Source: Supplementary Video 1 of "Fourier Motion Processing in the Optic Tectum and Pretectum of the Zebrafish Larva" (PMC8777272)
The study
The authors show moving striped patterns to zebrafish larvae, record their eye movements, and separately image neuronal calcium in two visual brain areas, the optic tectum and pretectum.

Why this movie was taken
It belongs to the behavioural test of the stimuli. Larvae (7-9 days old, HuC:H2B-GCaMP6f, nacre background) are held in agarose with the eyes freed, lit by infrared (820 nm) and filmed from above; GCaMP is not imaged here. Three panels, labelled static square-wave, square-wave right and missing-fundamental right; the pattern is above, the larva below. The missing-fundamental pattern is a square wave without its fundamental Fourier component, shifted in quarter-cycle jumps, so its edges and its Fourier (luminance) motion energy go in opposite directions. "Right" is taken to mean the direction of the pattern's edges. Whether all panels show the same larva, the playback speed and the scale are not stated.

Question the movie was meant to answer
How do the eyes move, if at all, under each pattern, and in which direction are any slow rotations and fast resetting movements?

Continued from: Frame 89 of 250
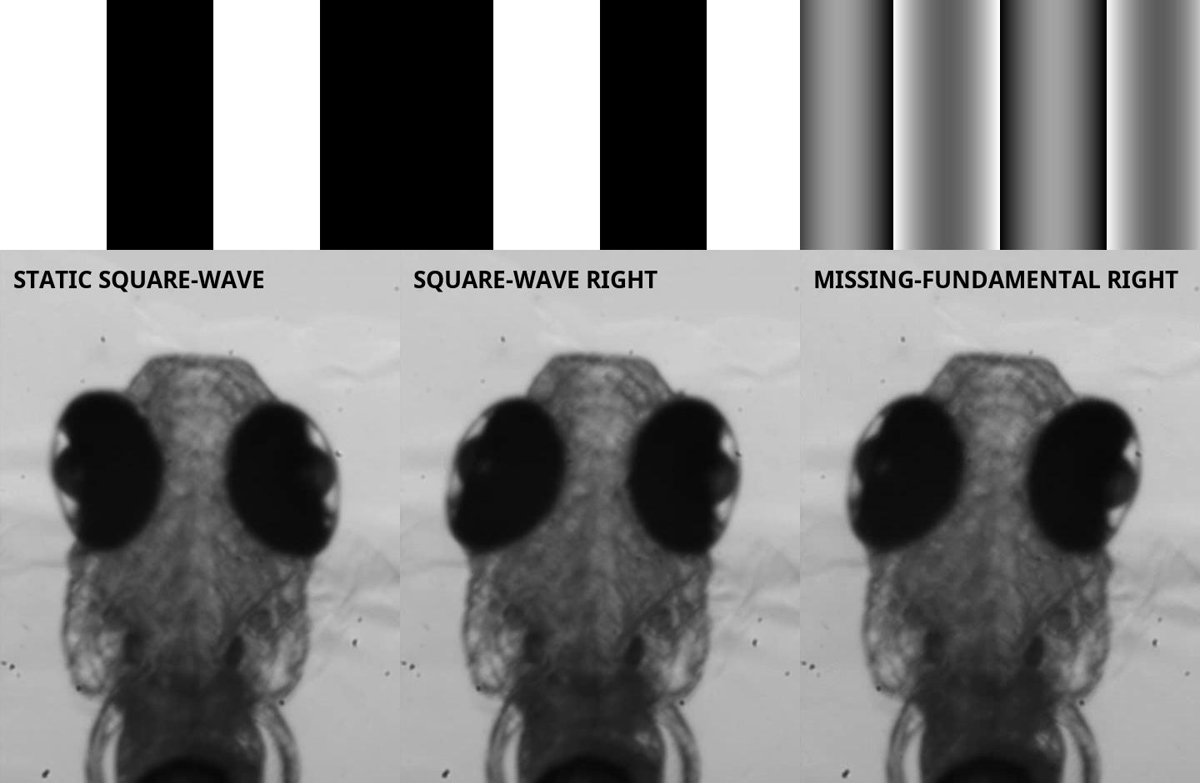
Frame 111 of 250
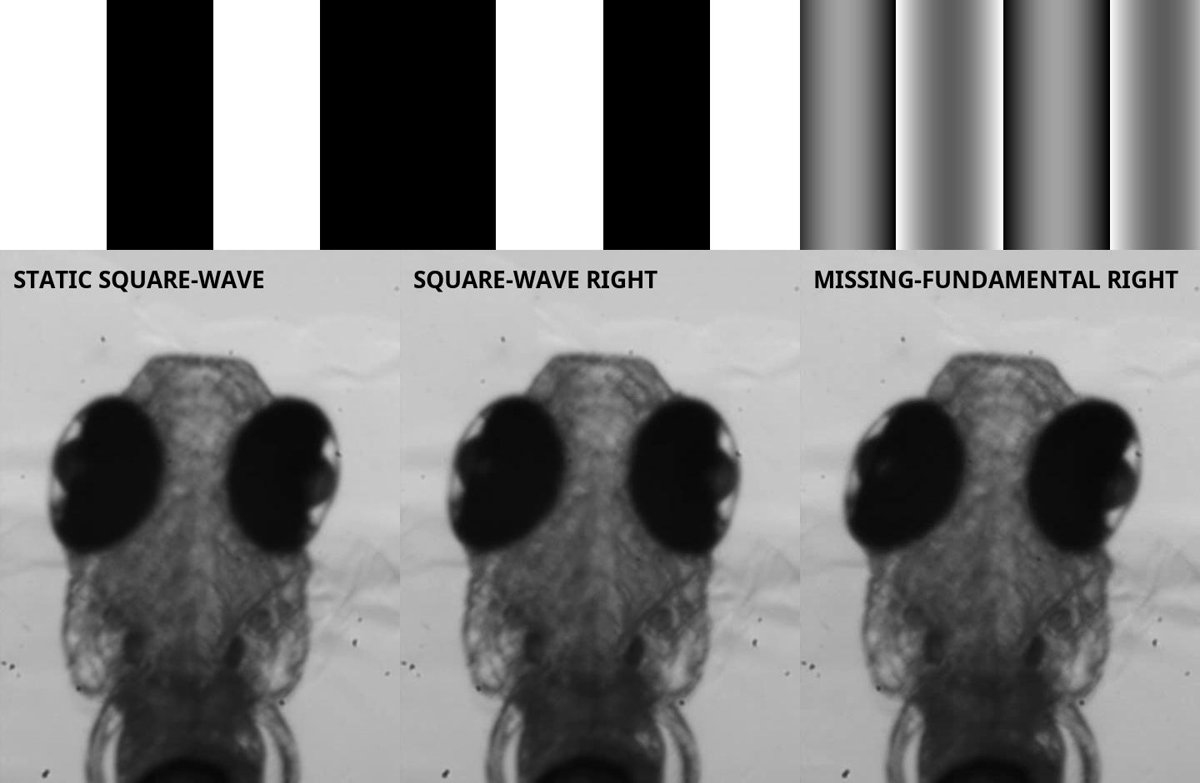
The square-wave larva resets and follows again within this interval, although it ends near the posture it started from. At frames 92–93 the eyes swing leftward by about 25° (left) and 18° (right), and they then rotate rightward by 22° and 15° up to frame 111. The return to almost the same rightward gaze is a completed nystagmus beat, driven by continued pretectal velocity input, and not a held position.

Under missing-fundamental the eyes drift leftward by 5–6° through frame 110 and then jump rightward at frame 111, the left eye's gaze noseward and the right eye's tailward, by about 10° and 8°. Hindbrain burst neurons probably drive the right lateral and left medial recti here. The saccade again opposes a slow phase that runs with motion energy and against the edges.

The static larva's eyes jump rightward by more than 20° at frame 106 and then mostly hold, another spontaneous alternation. Its saccades are as large as those under motion, but they separate held postures, whereas those in the moving-pattern panels separate slow rotations.

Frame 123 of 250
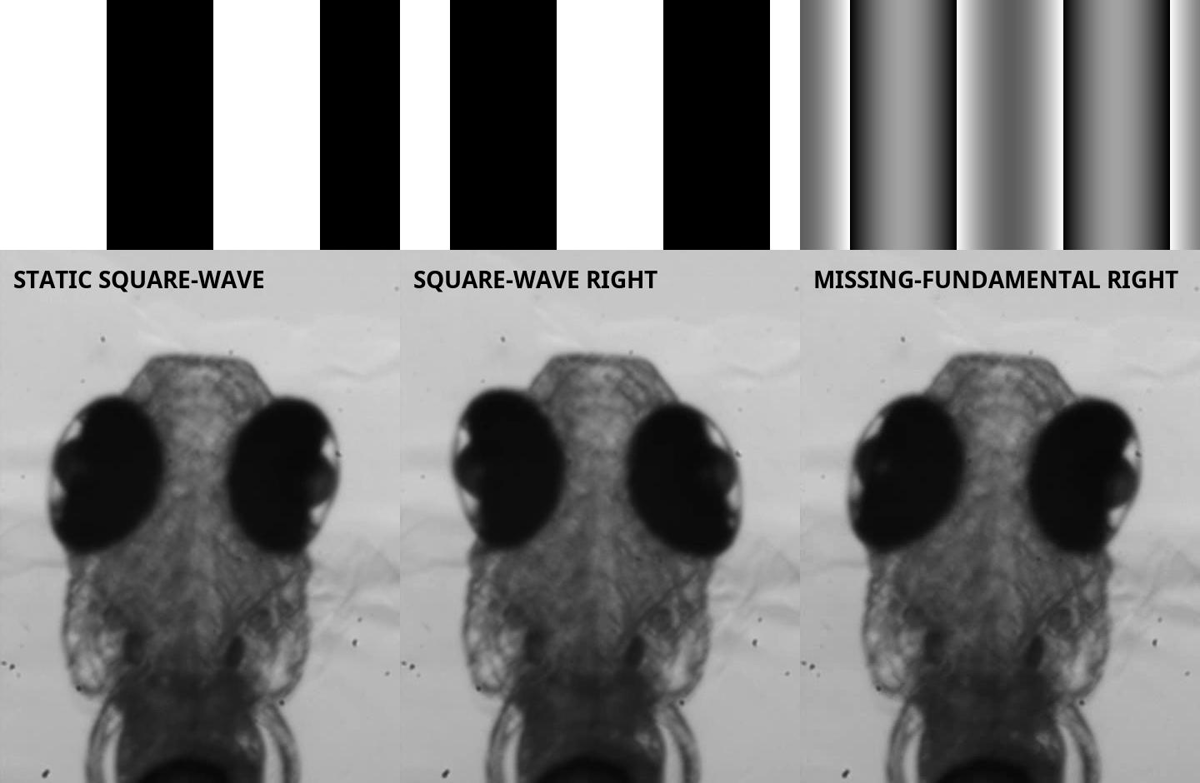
The square-wave larva makes another fast reset. Its eyes creep a last 3° rightward, jump leftward within one frame interval at frame 122 by 28° in the left eye and 20° in the right, and are already rotating rightward again by nearly 2° at frame 123. This is probably a saccade, with hindbrain bursts exciting the left lateral and right medial recti as the slow phase runs out of range. It leaves the eyes close to the posture reached after each earlier reset.

The missing-fundamental eyes complete their rightward saccade at frame 112 and then drift leftward by about 4° in both eyes, first quickly and then at about 0.3° per frame. That steady rate matches the preceding leftward phases, so it is more than post-saccadic relaxation, although relaxation may contribute to the first few frames.

The static larva's eyes stay within about 1°. The saccades in the two moving-pattern panels go opposite ways because the slow phases they interrupt go opposite ways, although both patterns' edges move right. The eyes are following luminance motion energy.

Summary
The zebrafish optokinetic circuit turns drift across the retina into compensatory eye rotation: direction-selective retinal and pretectal cells drive hindbrain circuits and the horizontal recti, and saccades reset the eyes. Times are frame numbers because playback speed is unknown. The notes end at frame 123; this summary covers all 250 frames. The head and agarose match so closely across panels that they probably show one larva.

Under the static grating the eyes hold gaze and jump spontaneously: left at 12, right at 44, left at 77–78, right at 106 and left at 135. The left eye alone jumps back right at 142, during a brief head movement. Both eyes go right at 204–205 and left at 232–233. Between jumps most drift is below 0.1° per frame, and the two eyes often creep in opposite senses.

Under the square wave the eyes rotate slowly rightward from the first frame and reset leftward at 34, 62–63, 92–93, 122, 160, 200, 225 and 240–241. The last two resets are smaller and come with head movement. Slow phases begin near 1.5–2° per frame and fade as gaze becomes eccentric.

Under missing-fundamental the eyes drift slowly leftward, at about 0.3° per frame, and reset rightward at 12, 43, 83, 111, 134, 183 and 219. One leftward jump, at 143 during head movement, breaks the pattern, but the leftward drift resumes after it.

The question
The movie answers it clearly for this recording. With no pattern motion there are held postures and spontaneous saccades. With the square wave, slow phases go right, with the edges, and resets go left. With missing-fundamental, slow phases go left, against the edges, and resets go mainly right. The eyes therefore follow motion energy: each step moves the edges 0.27 of a period right, but leaves the third harmonic 0.18 of its own cycle to the left.

Relaxation toward centre is a poor alternative. Square-wave slow phases cross from left gaze to far right gaze, and the static larva holds the same left posture without such drift. After 143 the missing-fundamental drift starts near mid-gaze and carries the eyes about 7° further left by 182. Relaxation may still add to the first frames after each saccade. The limits are one recording per pattern and one edge direction; gain cannot be calculated without the pattern's visual angle.

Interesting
1. The static larva alternates gaze at intervals of about 29–33 frames up to frame 135. This resembles the quasi-periodic left–right alternation, with a hindbrain oscillator as its likely pacemaker, described in larval zebrafish (PMC5608914). I am sure of the alternation and moderately confident of the cause. Imaging or ablating that population during long static recordings would test it.

2. Up to frame 200, square-wave resets start and land at nearly fixed postures, the left eye jumping each time from near −24° to near +4° (anticlockwise positive). Resets may be triggered at a set eccentricity and aimed at a preferred position. Confidence is moderate for triggering, low for aiming, because the start points vary too little to separate aim from size. Varying grating speed, then plotting landing against starting position, would separate them.

3. Under the square wave the left eye's slow phase is about 1.5 times faster than the right eye's, as expected if temporal-to-nasal motion drives an eye more strongly (PMC6910917). Under missing-fundamental the speeds are equal, although the right eye then moves temporal-to-nasal. Either the bias depends on drive strength or this larva's left eye simply moves more. Confidence is low. Leftward square-wave and leftward missing-fundamental trials in the same larva would decide.

